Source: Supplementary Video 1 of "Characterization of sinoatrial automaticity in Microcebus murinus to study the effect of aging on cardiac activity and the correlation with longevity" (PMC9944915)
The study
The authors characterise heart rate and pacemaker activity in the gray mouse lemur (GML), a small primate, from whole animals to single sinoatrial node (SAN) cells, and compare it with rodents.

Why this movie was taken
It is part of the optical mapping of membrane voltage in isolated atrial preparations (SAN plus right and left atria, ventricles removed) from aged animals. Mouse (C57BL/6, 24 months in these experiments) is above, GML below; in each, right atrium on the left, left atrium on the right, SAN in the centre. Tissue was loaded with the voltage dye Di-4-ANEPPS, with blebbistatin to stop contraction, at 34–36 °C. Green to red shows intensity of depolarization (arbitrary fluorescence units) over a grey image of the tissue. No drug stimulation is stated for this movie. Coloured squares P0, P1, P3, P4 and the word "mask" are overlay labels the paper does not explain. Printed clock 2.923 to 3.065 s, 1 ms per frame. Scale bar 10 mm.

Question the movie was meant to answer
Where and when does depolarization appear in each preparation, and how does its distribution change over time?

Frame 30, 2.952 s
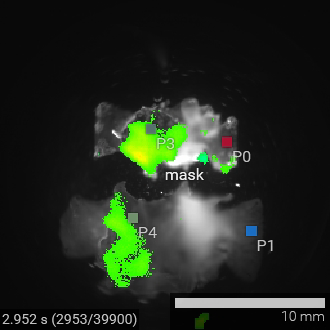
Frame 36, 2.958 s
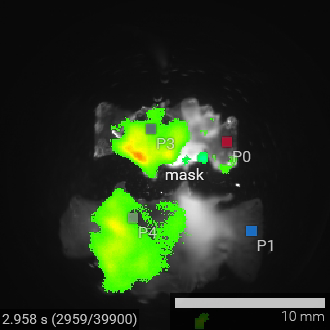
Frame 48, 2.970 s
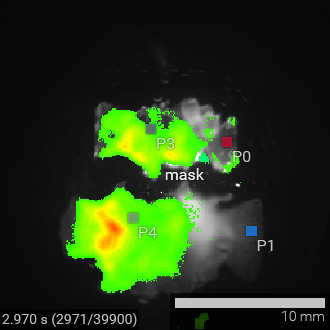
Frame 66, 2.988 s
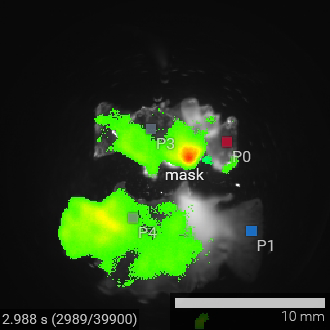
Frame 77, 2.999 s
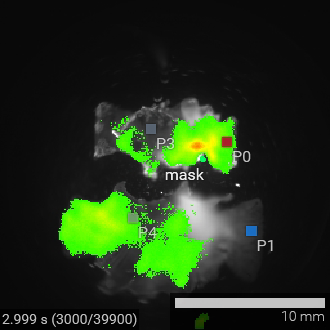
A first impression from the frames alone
Weak signals rise and fall together in two electrically separate preparations. Seen: the mouse left atrial rim swells and shrinks at about 2.970 to 2.988 s. The sparse patch in GML bright interatrial tissue peaks near 2.978 s and is gone by about 2.986 s. Green specks also appear beside off-tissue debris around frames 53 to 57. The notes explain these separately. Inference: independent hearts and non-living debris should not share timing, so a brief lamp, bath or motion disturbance may lift bright or edge pixels over the cutoff. It would weaken the reading of these patches as muscle or passive current and could slightly inflate the mouse junction peak.

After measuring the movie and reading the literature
Faint patches in two hearts briefly coincide
Barely visible coloured patches in a mouse and a mouse-lemur atrial preparation do flicker on and off within the same 10-15 ms, but this single movie cannot tell a small shared optical disturbance from two weak local signals that happen to overlap.

The two tests that would settle this cannot be run. The grey image under the colours is frozen, so there are no raw traces from debris or background, and the movie stops before the event phase of the second mouse beat. A third test, looking for a bump in bright lemur pixels already coloured, was run but failed its control: an injected bump of five display units was not detected. I give it no weight.

What is seen: a mouse and a lemur atrial preparation share one bath and camera but no muscle. Faint patches in both swell and fade together once, at about 2.970-2.988 s. In frames 50-60 fall 63 of 109 short episodes in the mouse left atrial rim, 69 of 191 in upper mouse tissue and 65 of 223 in lemur bright tissue. Beside an off-tissue bright speck, one pixel under a strict mask and three under a loose one light over the same frames. The timing is confirmed; the debris evidence is tiny.

What is untested is the cause. For separate local signals: the mouse rim rises with the mouse right atrial wave, again with the mouse junction, and regrows when the next mouse beat begins. The lemur patch adjoins the lemur wavefront and its onset moves outward (r=0.47, CI 0.27-0.70, 85 pixels). The beats started about 5 ms apart by chance, so weak late phases would overlap anyway (inference).

For a shared disturbance: the patches and debris switch off within a few milliseconds of one another, and bright pixels are likelier to light in two of three regions tested. Against it: one debris pixel lights again at frames 119-124, when no lemur patch pixel repeats. Image shift alone is unlikely, because its direction did not survive adjustment for brightness.

I put separate signals at about 50% and a shared component at about 40%. The lemur patch clears the cutoff by only about 1-4 of 105 hue units, so little would be needed to create it. What a disturbance does below the cutoff is hidden, so its effect on the mouse junction, which reaches level 103, has no strict bound; the visible rises elsewhere are a tenth of that or less.

The source paper does not discuss this. Small motion and illumination artefacts are well known in this method. The practical point is narrow: sparse interatrial specks in this movie should not be read as lemur conduction without raw traces over many beats.

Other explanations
1. Small shared optical disturbance (lamp, liquid surface, vibration) added to local signals: about 40%. For: 3 adjacent off-tissue pixels; close switch-off times; brightness predicts lit pixels in mouse right side (1.16 [0.79,1.90]) and GML bright side (1.93 [1.48,3.09]). Against: brightness does not predict the mouse RA edge (0.04, CI spans 0); a re-lit debris pixel at 119-124 comes with 0 of 645 GML and 5 of 627 mouse-right pixels lighting in both windows. The direct test, a bump in already-coloured bright GML pixels, has no power: injecting 5 units gives 2.95 with CI -0.69 to 10.9, so its null is not evidence.
2. Rigid image shift as sole cause: about 7%. For: lit pixels lie on upper-right flanks in five regions (125-162 degrees). Against: adjusted for brightness, direction is null in GML (gx 0.02, gy -0.32, CIs span 0) and weak in mouse (gx -0.23 [-0.54,-0.08]).
3. Stray light from the neighbouring mouse LA onto the debris: disfavoured; debris is off at frames 82-98 when that LA is red.
4. Pixel noise alone: unlikely for tissue patches, possible for the 1-3 debris pixels.

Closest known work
Nearest opened: PMC10952556, review of optical mapping of contracting hearts. Same: small motion with uneven illumination or dye distorts weak dF/F signals, and common illumination artefacts are removable by ratiometry. Differs: no two-preparation or debris control in the passages read. PMC6698704 (opened): mouse sinoatrial mapping; bubbling is stopped because bubbles and solution motion distort signals. Differs: one preparation. PMC7264405 and PMC6224482 (search results only): motion artefact and tracking. One search for shared noise across two preparations returned nothing matching. What is left as new: only the possible use of a second preparation as an internal control.

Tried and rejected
- Raw background and debris traces: cannot be run, underlay frozen.
- Repeat across beats at the event phase: cannot be run, movie too short.
- Bump in already-coloured GML pixels: median showed none, but the injection control failed (5 units undetected), so I withdraw it as evidence. Raw bump values were mixed: GML 70-90 grey +3.79, GML above 120 about -1, mouse above 160 +2.2.
- Direction-of-shift test: apparent agreement not sustained after adjustment.
- Debris as scatter from mouse LA: timing wrong.
- Second shared episode at 112-132: 5 mouse and 0 GML pixels in common; one debris pixel repeats.
- GML specks at 136-143: mostly the border of the lit GML LA.

